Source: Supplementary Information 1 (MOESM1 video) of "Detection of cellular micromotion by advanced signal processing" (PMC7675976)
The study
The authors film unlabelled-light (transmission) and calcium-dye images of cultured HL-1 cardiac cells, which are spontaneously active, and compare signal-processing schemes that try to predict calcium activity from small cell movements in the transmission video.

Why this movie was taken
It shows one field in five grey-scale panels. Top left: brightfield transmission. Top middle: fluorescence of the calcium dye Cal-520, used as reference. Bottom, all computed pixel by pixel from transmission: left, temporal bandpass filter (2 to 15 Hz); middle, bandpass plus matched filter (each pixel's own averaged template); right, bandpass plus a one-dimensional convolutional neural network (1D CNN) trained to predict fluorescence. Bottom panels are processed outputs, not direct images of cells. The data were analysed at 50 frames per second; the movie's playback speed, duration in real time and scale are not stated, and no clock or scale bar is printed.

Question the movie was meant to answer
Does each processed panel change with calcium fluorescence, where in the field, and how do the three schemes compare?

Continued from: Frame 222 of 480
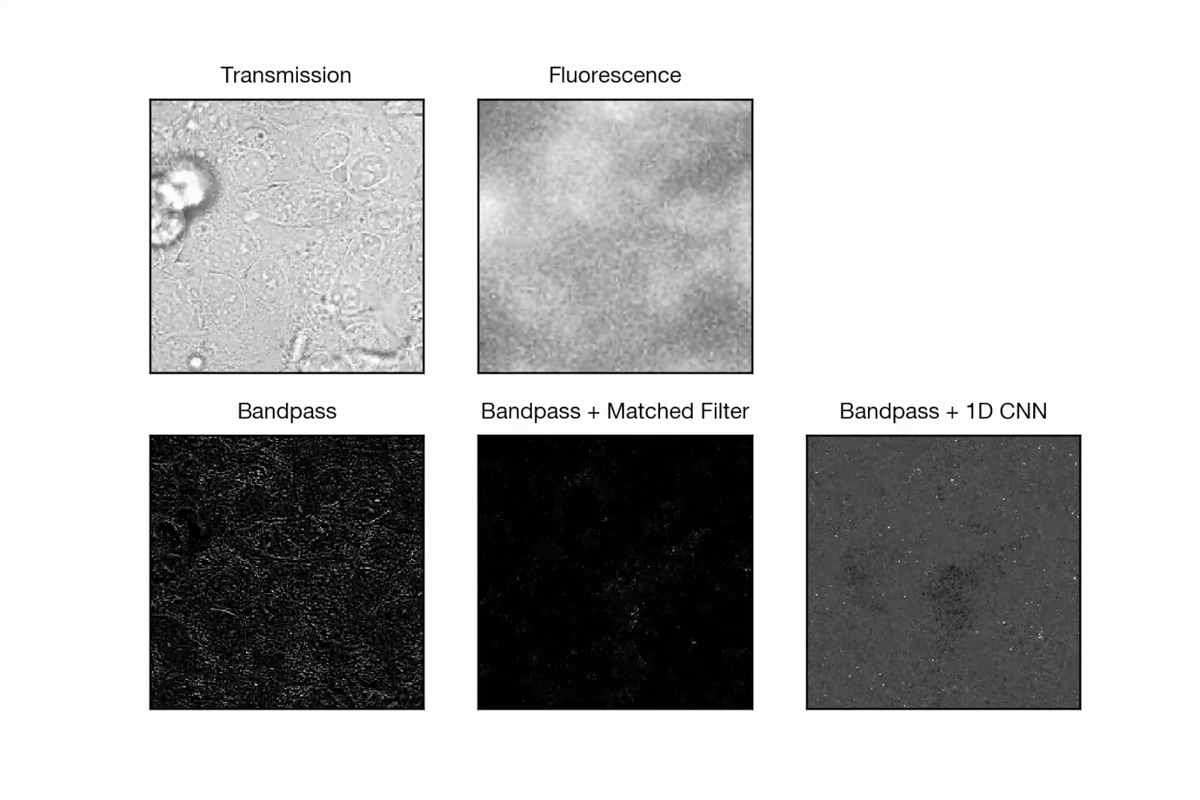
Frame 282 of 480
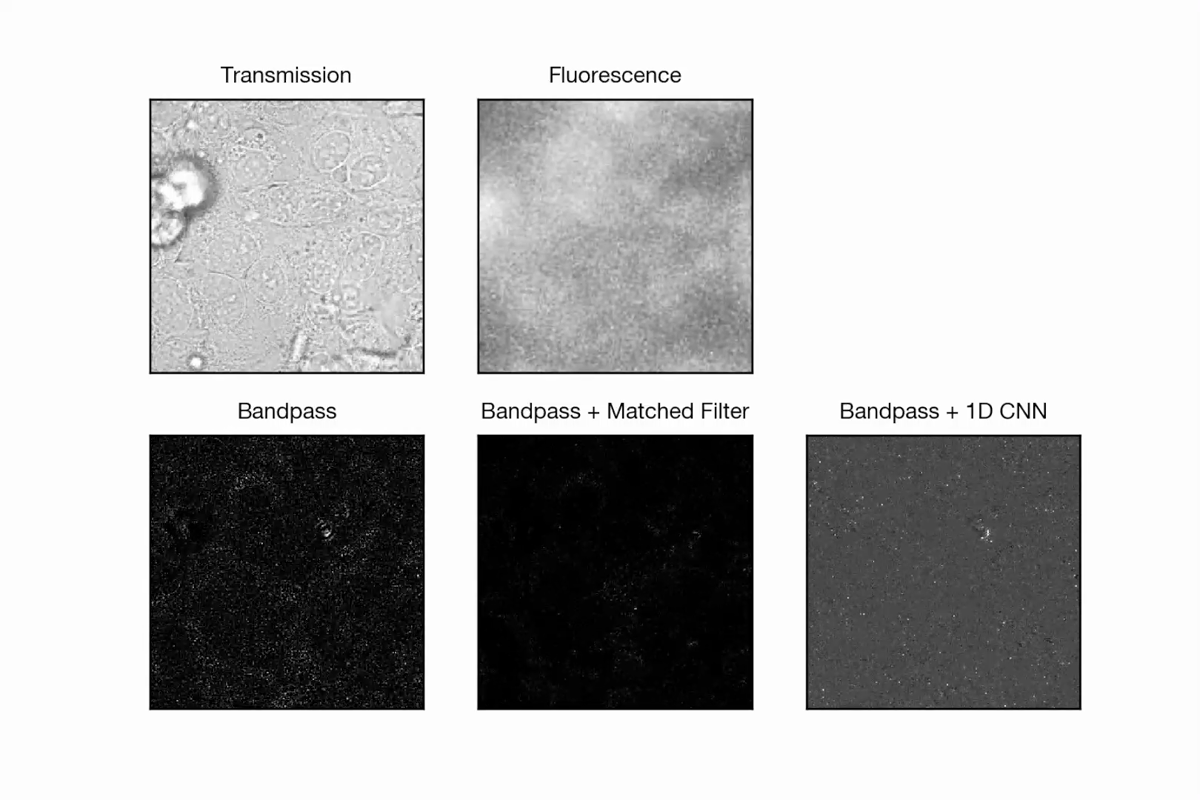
The sheet rests after its second beat, with no new Cal-520 rise and no burst of motion in the central cells. The first two calcium rises came about 130 movie frames apart, so a pause here fits a similar rhythm, presumably while the cells keep their stores filled and drift toward the next spontaneous depolarisation. The CNN's dark patch over the central group fades early and leaves an even background, as after the first beat. The field-wide outlines of nuclei and cell edges also weaken without any calcium change, again favouring vibration.

The granule beyond the central group, near the tip of a spindle-shaped outline, becomes active again and shows fine fringes in bandpass, as a small refractile body could when it shifts or changes focus. It stays almost in place, so confined jostling is likelier than long-range transport. The CNN brightens there while calcium is quiet, a local false positive that the matched filter largely rejects.

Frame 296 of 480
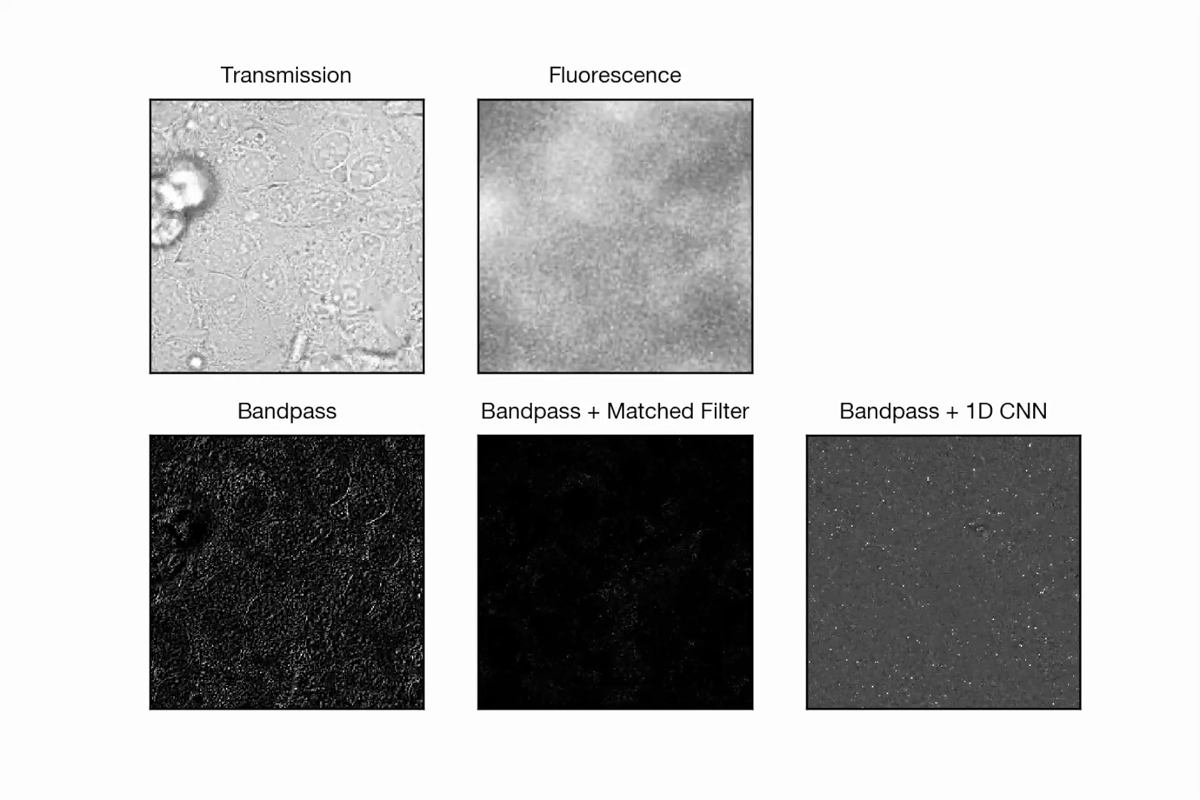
The sheet is still resting between beats: Cal-520 keeps its uneven pattern with no rise, and the matched filter stays almost silent. At the earlier spacing of about 130 movie frames, the next calcium rise would come near frame 320, so the cells are probably still in diastole.

Late in the interval, bandpass outlines sharpen across nuclei, cell borders and the rounded bodies together, giving an embossed look. A small shift of the whole image would do this, whereas contraction should favour the central group and accompany calcium. The CNN stays even over the cells, so neither trained nor template-based scheme mistakes this shared movement for a beat.

The granule beyond the central group quiets and its fringes fade, which fits intermittent jostling. The CNN's bright spot there gives way to a faint dark one while calcium stays flat. This supports darkness as a processing undershoot after motion, not a sign of calcium or slow relaxation.

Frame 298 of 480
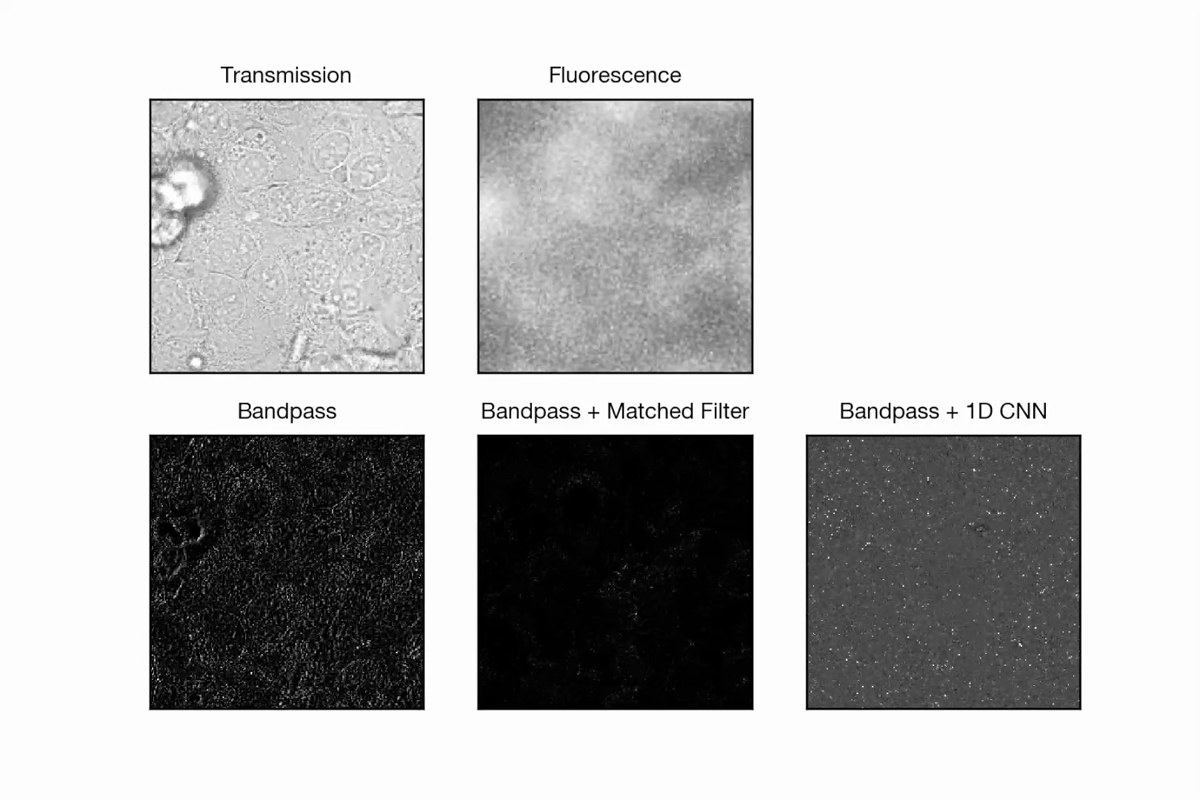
The sheet is still in diastole: Cal-520 does not rise, and the central cells produce no local burst of motion. The CNN has not yet formed the dark patch that preceded both earlier beats.

The shared outlines of nuclei and cell borders nearly vanish for one frame, then return more weakly, with different edges of the rounded bodies now lit. A back-and-forth shift of the whole image could do this, with the filter responding to each swing. Such a rapid change across the field, with calcium flat, again favours vibration over contraction, since myofilaments would need a calcium rise to shorten together. The CNN and matched filter do not turn it into a predicted beat. A few faint matched-filter specks over the central group are too weak to call an onset.

The CNN's dark spot at the granule shrinks, which fits an undershoot fading after the granule's last movement.

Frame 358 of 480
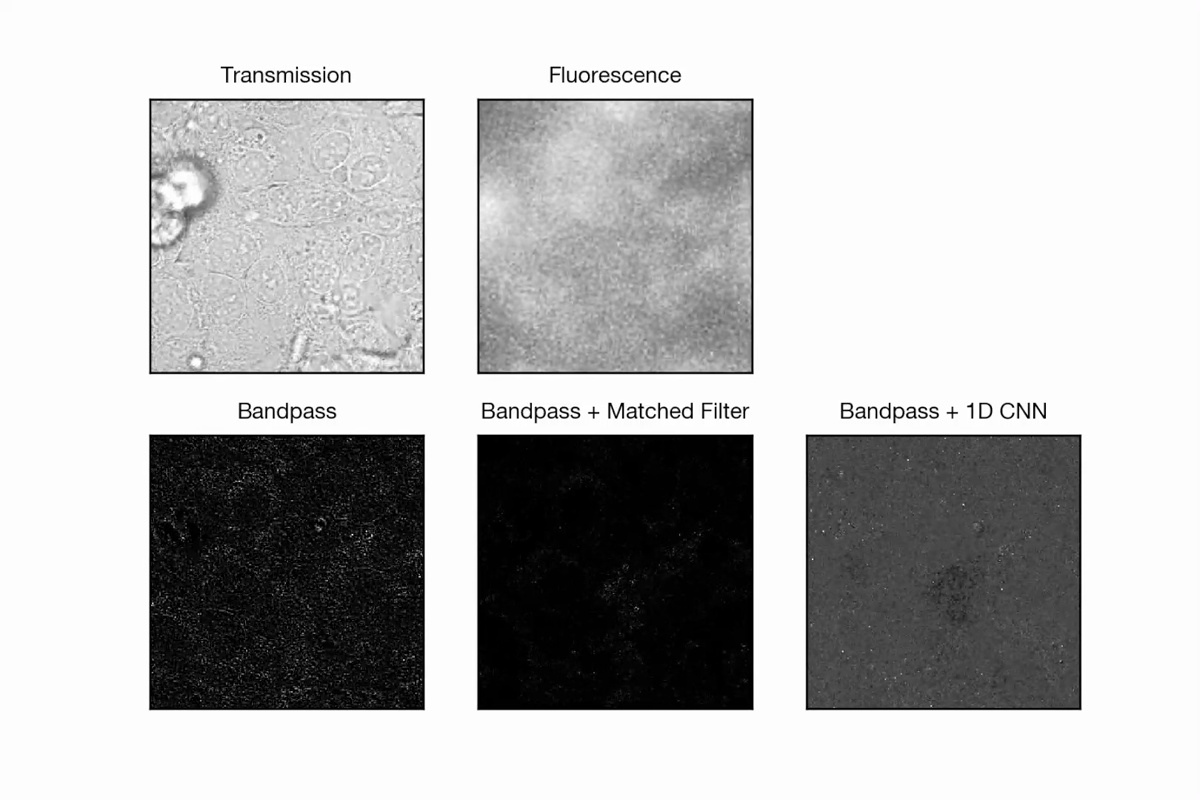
The sheet stays in diastole longer than before: Cal-520 keeps its uneven resting pattern throughout, and the central cells make no burst of motion. My estimate of a calcium rise near frame 320 was therefore wrong. The pause already exceeds the earlier spacing of about 130 movie frames, so the rhythm is irregular. The trigger cells, which may lie outside this field, are probably depolarising more slowly or variably, though one long interval cannot show why.

The CNN now darkens over the central group, with a fainter side patch, as it did before both earlier beats. No bright phase or calcium rise came first, so this is not an after-beat undershoot. If the network or filter uses upcoming frames, a third beat is probably near; subtle late-diastolic movement is another possibility. The matched filter shows only weak central specks.

The granule moves intermittently, and the CNN flips between dark and bright there while calcium stays flat, again independent of beating.

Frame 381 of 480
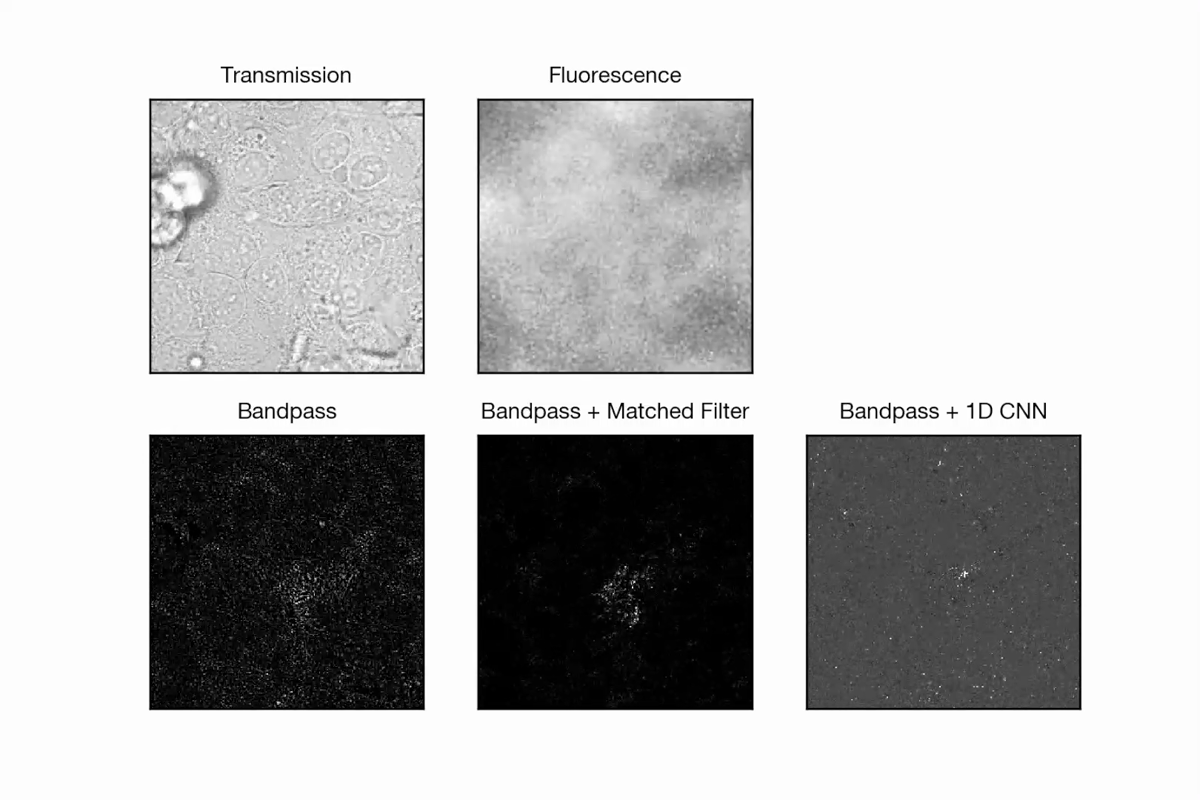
The sheet fires its third calcium transient after a long diastole: Cal-520 stays flat until late in the interval, then brightens partway across most of the field at frame 379 and holds that level. This rise comes about 190 movie frames after the second, against about 130 between the first two, so pacing is irregular but excitation still recruits the whole sheet. Several rounded patches again stay dimmer at onset, fitting delayed nuclear calcium or uneven dye loading.

The central cells are probably beginning to shorten. Faint matched-filter specks appear there a few frames before Cal-520 visibly rises, then strengthen with it. Bandpass texture gathers in the same group, peaks one frame after the calcium step and thins again, the same early lobe and gap as in the first two beats, so it is probably filter ringing before the main movement. A third return to this group makes a lasting local property more likely than chance.

The CNN's dark patches are still present when calcium first rises and clear over the next two frames, leaving a small bright cluster at the upper part of the central group. The predicted beat did follow, which supports a network or filter drawing on upcoming frames, though subtle pre-beat movement remains possible.

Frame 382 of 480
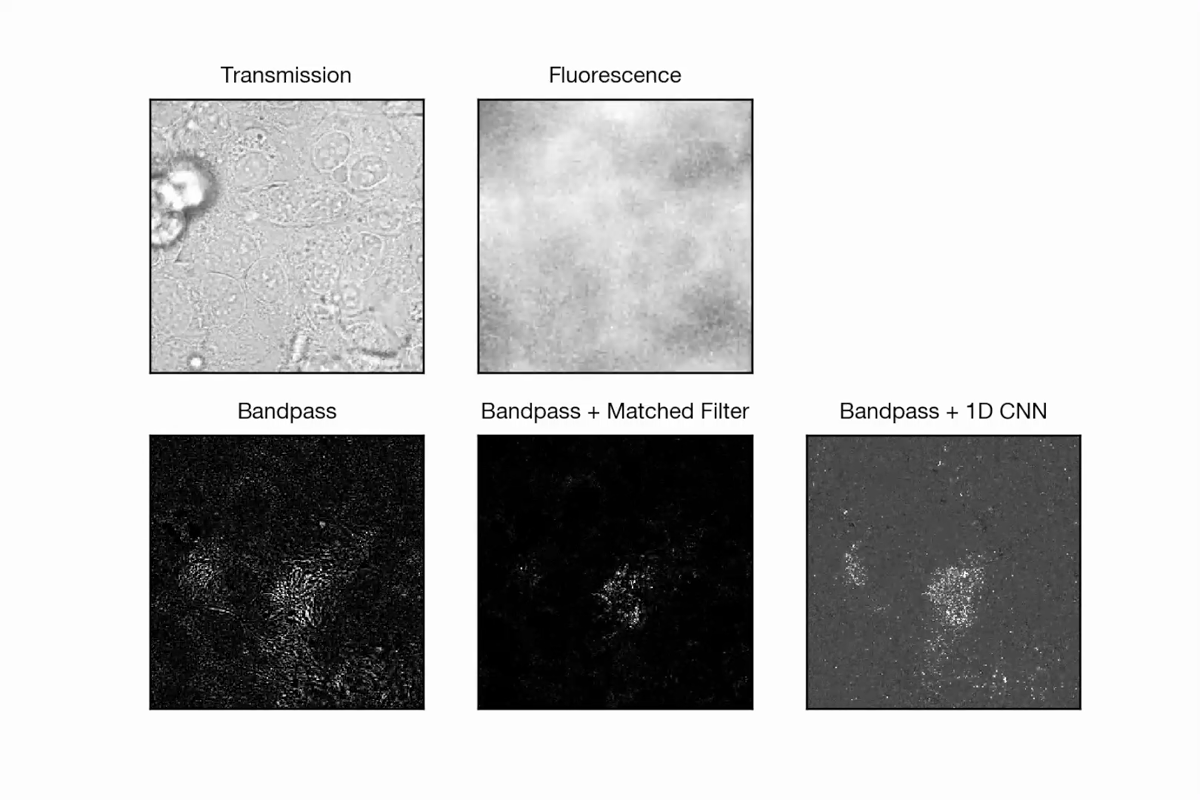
The sheet is on the steep upstroke of its third calcium transient, and the main shortening now begins. Cal-520 brightens further over nearly the whole field within one frame, as expected while ryanodine receptors are still releasing stored calcium, and the rise is again largest in the central group. Bandpass texture becomes dense in that group and appears in the side patch and the corner cells. This main movement comes three frames after the first visible calcium step, the order expected of excitation-contraction coupling, although the Cal-520 panel refreshes too coarsely to give the delay exactly.

The CNN flips to bright across the central group, with a sparse trail beyond it and weaker patches at the side and corner. This again follows calcium onset, as in the second beat. The matched filter strengthens modestly in the central group and shows the side patch only faintly, so it misses cells the CNN recovers.

The corner cells move next to an area where Cal-520 stays relatively dim, so low brightness there probably reflects dye loading or thickness more than a missing transient. Most of the sheet still brightens in Cal-520 without a CNN response.

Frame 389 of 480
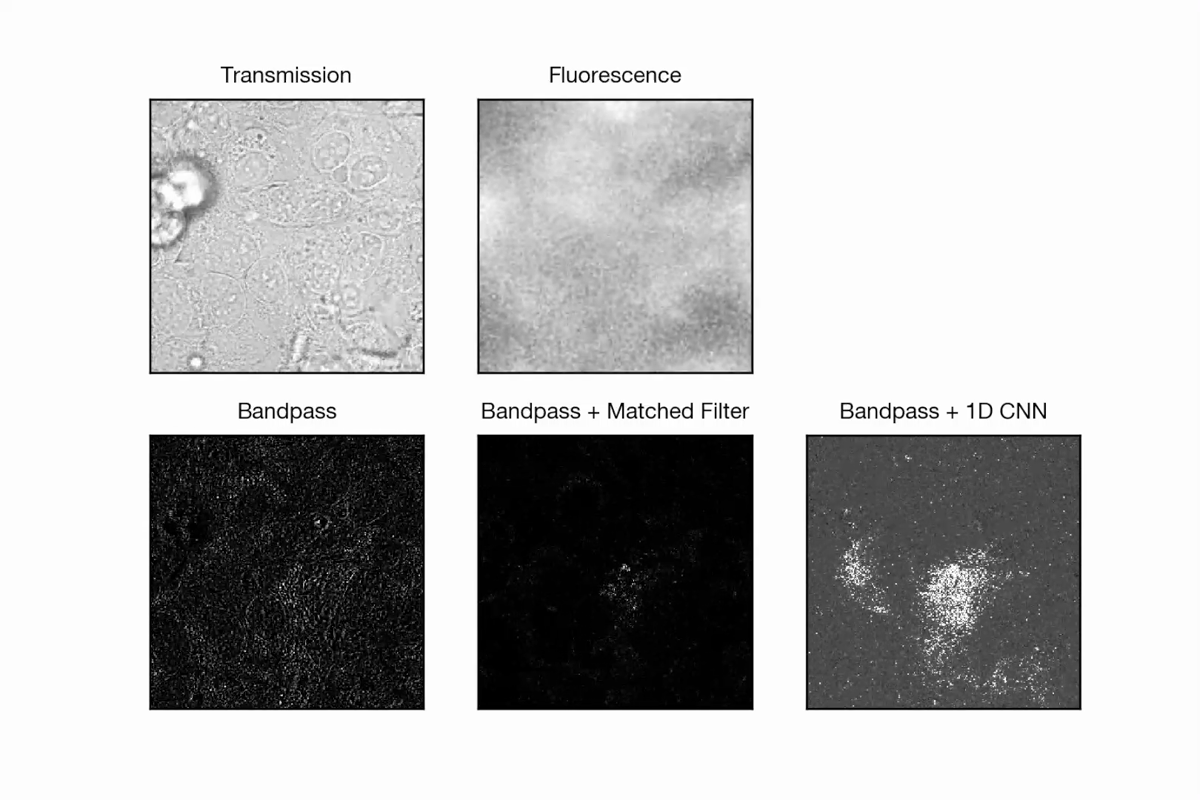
The sheet passes its third calcium peak and clears calcium quickly, while fast shortening ends with calcium still well raised. Bandpass texture stays strong in the central group for about two frames, then collapses, with the corner cells quieting slightly earlier. Cal-520 loses about 40% of its rise across the field by the end of the interval and rather more in the central group. The cells are probably near peak shortening or relaxing too slowly for the filter, as in the second beat.

The rounded patches that were dim at onset fill in as their surroundings dim, several of them over nuclear outlines. This repeat again fits nuclear calcium lagging cytosolic calcium; uneven loading alone should not change the pattern so quickly.

The CNN brightens over about two frames, then holds across the central group, a curved side strip and scattered corner cells. Its prediction outlasts the motion burst, whereas the matched filter shrinks to a weak central remnant. The longer diastole has not visibly changed which cells respond, supporting a lasting local property that reveals motion.

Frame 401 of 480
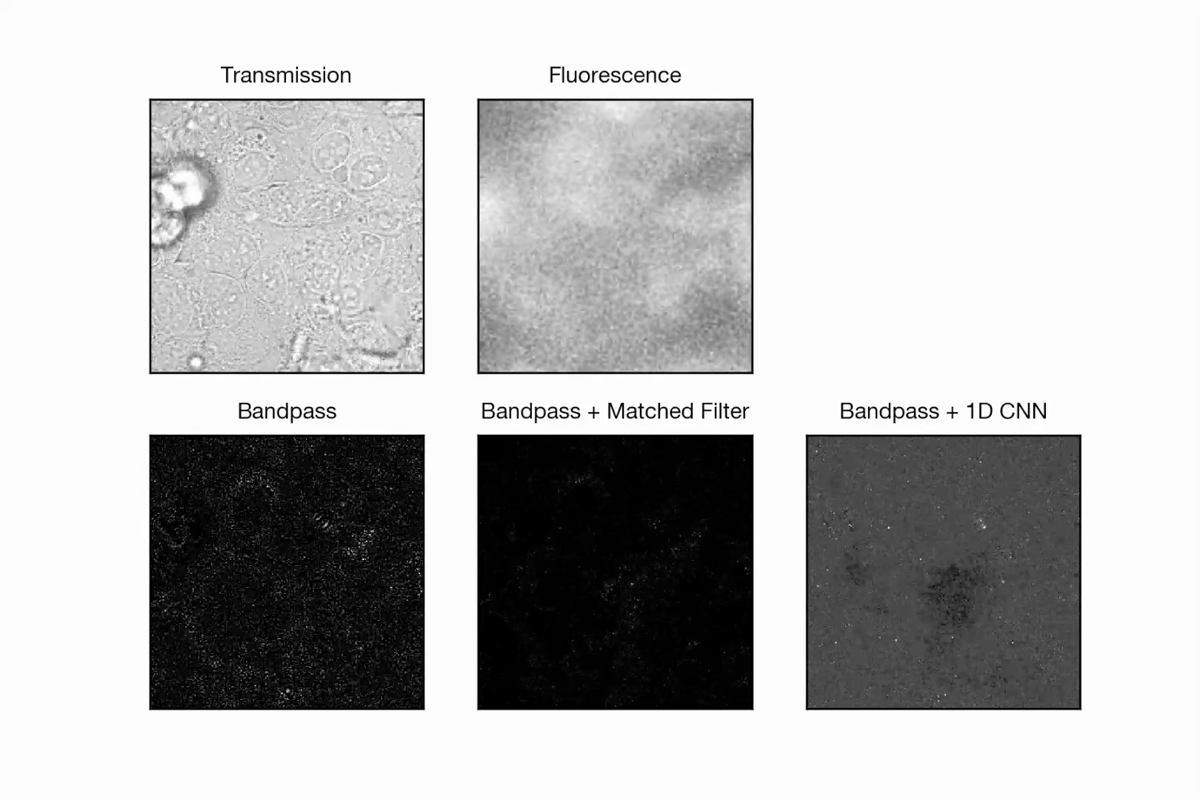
The sheet is in the declining phase of its third beat: Cal-520 falls smoothly from about 60% to about a third of its rise, as expected while SERCA and the sodium-calcium exchanger work against residual release. Some rounded patches now stand out against dimmer surroundings, again fitting late-decaying nuclear calcium. A slow, elongated area beside the central group also stays bright without matching one clear nucleus, so some cells probably clear calcium more slowly as a whole.

The CNN output switches off more sharply than Cal-520. Its brightness fades in step over the corner cells, side patch and central group, which pass half height together and reach neutral within a frame of each other, before the central group and side patch turn dark. The weaker patches only look as if they vanish first, so there is no sign of a travelling wave of relaxation. A third such cut-off, with darkness while about a quarter of the central calcium rise remains, again fits a processing undershoot.

The central cells show no new bandpass burst, and the matched filter stays at a weak background there. The granule beyond them is active again and gives another isolated bright spot in the CNN.

